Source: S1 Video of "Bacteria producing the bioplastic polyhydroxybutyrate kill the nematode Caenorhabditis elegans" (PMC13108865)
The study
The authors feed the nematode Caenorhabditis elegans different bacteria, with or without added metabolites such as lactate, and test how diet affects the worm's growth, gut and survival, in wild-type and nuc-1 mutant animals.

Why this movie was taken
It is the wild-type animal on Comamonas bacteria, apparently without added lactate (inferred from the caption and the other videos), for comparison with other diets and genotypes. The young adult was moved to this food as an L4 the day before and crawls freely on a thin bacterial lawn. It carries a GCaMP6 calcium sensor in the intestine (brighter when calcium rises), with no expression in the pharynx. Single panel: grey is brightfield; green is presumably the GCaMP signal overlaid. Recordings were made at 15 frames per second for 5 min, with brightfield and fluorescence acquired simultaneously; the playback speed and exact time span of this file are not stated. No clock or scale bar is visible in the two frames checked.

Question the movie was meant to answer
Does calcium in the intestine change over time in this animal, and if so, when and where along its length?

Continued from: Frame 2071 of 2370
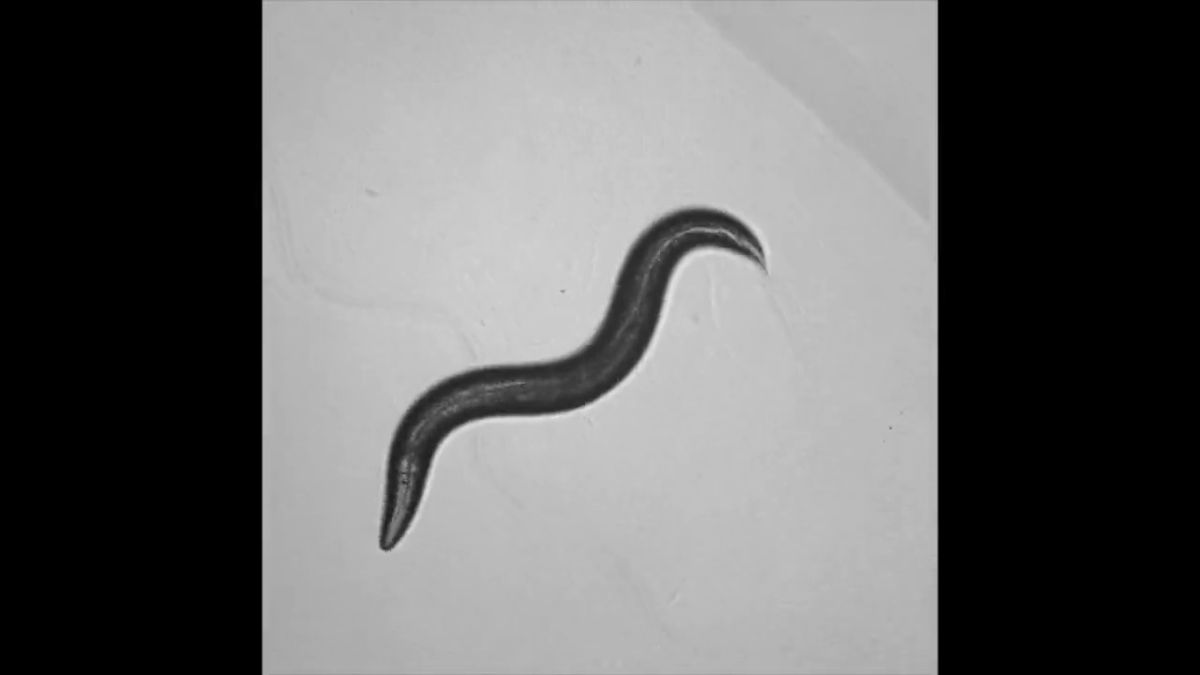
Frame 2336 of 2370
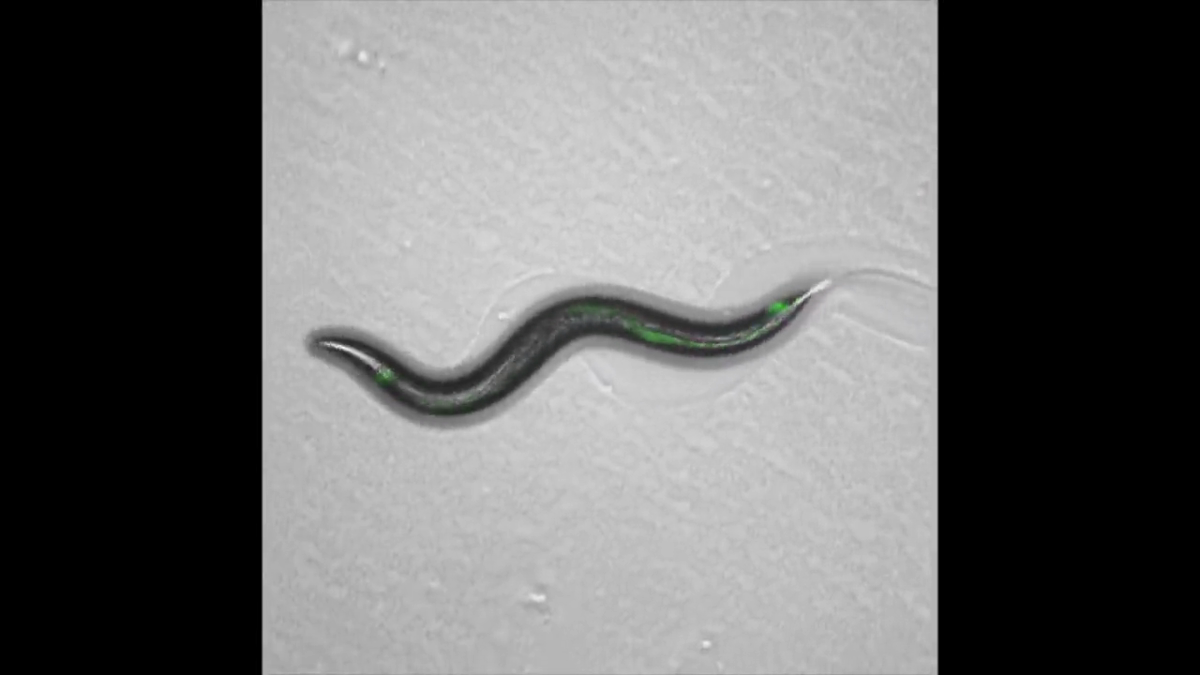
The intestine ends its quiet phase and fires a seventh gut-wide calcium wave, again starting at both ends. The foremost cells rise from dark to a trace and stay weak for at least 44 frames (about 6 s) while the tail is dark; the rearmost cells then ignite and lead the rest of the gut by about 10 s. Both ends appear to double or more at once during this lead, but the whole image comes into focus at that moment, so the jump is not good evidence that the two ends are coupled.

Posterior and anterior halves then join within about 0.5 s of each other, except for the midbody stretch probably masked by the gonad, so the direction of spread is not resolved in this cycle. Later the anterior gut is down to a trace, with posterior-midbody patches and both end patches still lit. The peak is about 360 frames, or 48 s, after the sixth, so the rhythm persists.

The body shortens by about 5-6% at the peak and again about 3 s later, with the head end compressed, matching posterior then anterior contraction. The worm crawls forward throughout, across older tracks and probably on the lawn. No expulsion is visible.

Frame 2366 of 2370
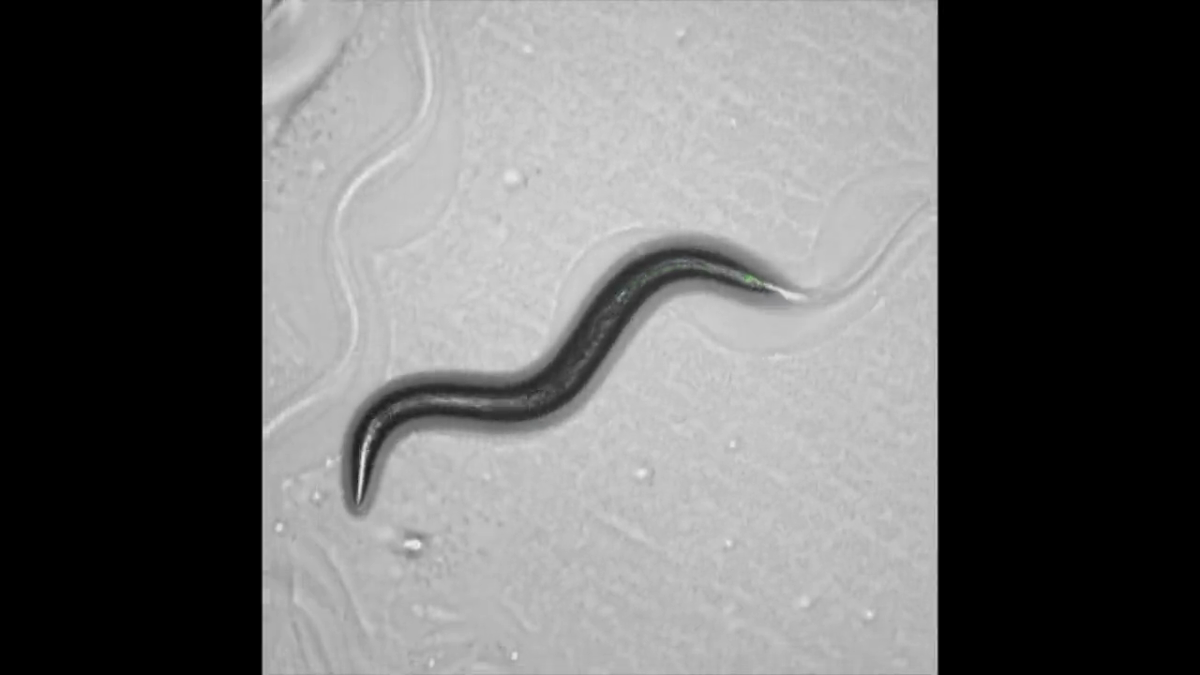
The intestine nearly finishes clearing its seventh calcium wave, in the same regional order as before. GCaMP6 in the anterior gut behind the foremost cells is all but gone within 5 frames (0.7 s). The foremost cells fade to below detection within about 20 frames, and the posterior-midbody patches shrink to a trace. The rearmost cells dim to a small patch but are still lit as the movie closes, so their return to rest and any late rebound go unseen. SERCA pumps are probably refilling the ER throughout.

Across the recording, this gut answers the question clearly: calcium rises in seven gut-wide waves 43-54 s apart, with both ends active before the middle. The first four sweep from tail to head in about a second, favouring a tail pacemaker; in later waves the two halves join almost together, so the foremost cells' role is unresolved.

Body wall muscles keep driving forward crawling through several bends, toward an older track. Paired body shortenings accompany the waves, so the gut rhythm is probably driving defecation contractions, although expulsion itself is not visible.

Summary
The intestine behaves as a rhythmic calcium oscillator. GCaMP6 is undetectable at rest (frame 121), then reports seven gut-wide waves, peaking near frames 208, 531, 855, 1198, 1528, 1935 and 2295. The title card that fills the first 120 frames gives 4x playback; with a five-minute recording this puts the peaks at about 12, 55, 98, 144, 188, 242 and 290 s, spaced 43-54 s apart.

In every cycle the foremost cells brighten weakly for seconds, the rearmost cells ramp up strongly for 5-14 s, and the middle then joins within about a second. The anterior gut behind the foremost cells clears first and the tail last, usually followed by a quiet phase. From other work, IP3-receptor release in posterior cells probably starts each wave, gap junctions recruit neighbours, and SERCA pumps refill the ER; the movie does not test these molecules. The body shortens by about 3-6% as each wave fills the gut and again about 3-4 s later, usually with the head end compressed, as in the posterior and anterior contractions of defecation. Crawling is mostly forward, with brief retreats around the first three waves, a longer reversal near frames 1053-1077 and a sharp turn near 2066. Expulsion could not be confirmed.

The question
Yes: intestinal calcium changes over time. The movie answers "whether" and "when" clearly, and "where" largely. Frames 121, 1701 and 2071 show rest; frame 801 shows both ends lit around a dark middle; frame 1216 shows a wave with the anterior gut already dimming; frames 1986 and 2366 show late clearance, with the tail still lit. The first four waves run from the posterior half to the anterior half within about a second. In the fifth the anterior half follows by only about half a second, and in the last two the halves join too closely to order, so a second, anterior start is possible then. Midbody is probably masked by the gonad, and weak calcium may fall below the display threshold. One animal cannot show an effect of *Comamonas*.

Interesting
1. The foremost cells light before the tail in all seven cycles, without visible spread backward. They could be a second, semi-independent oscillator. I am confident of the pattern, but only moderately of independence, because sensor expression may be higher there. A calcium-insensitive reference fluorophore, plus innexin mutants such as *inx-16*, would test this.

2. The tail brightens again after the second, third and fourth waves (frames 606, 929 and 1273), slightly after the first, and not after the fifth. Renewed release could fail to spread into refractory neighbours. Confidence is moderate for the pattern and low for the cause, since tail orientation changes. Ratiometric imaging in immobilised worms, with *itr-1* alleles, could separate the two.

3. The tail's lead before the middle joins varies from about 5 s in the first cycle to 14 s in the sixth, with the others 7-10 s; the longest lead falls in the longest cycle. Recruitment may depend on downstream excitability as well as tail firing. Confidence is moderate, from few cycles. Faster imaging across many animals, with partial innexin knockdown, could test whether weaker coupling lengthens the delay.

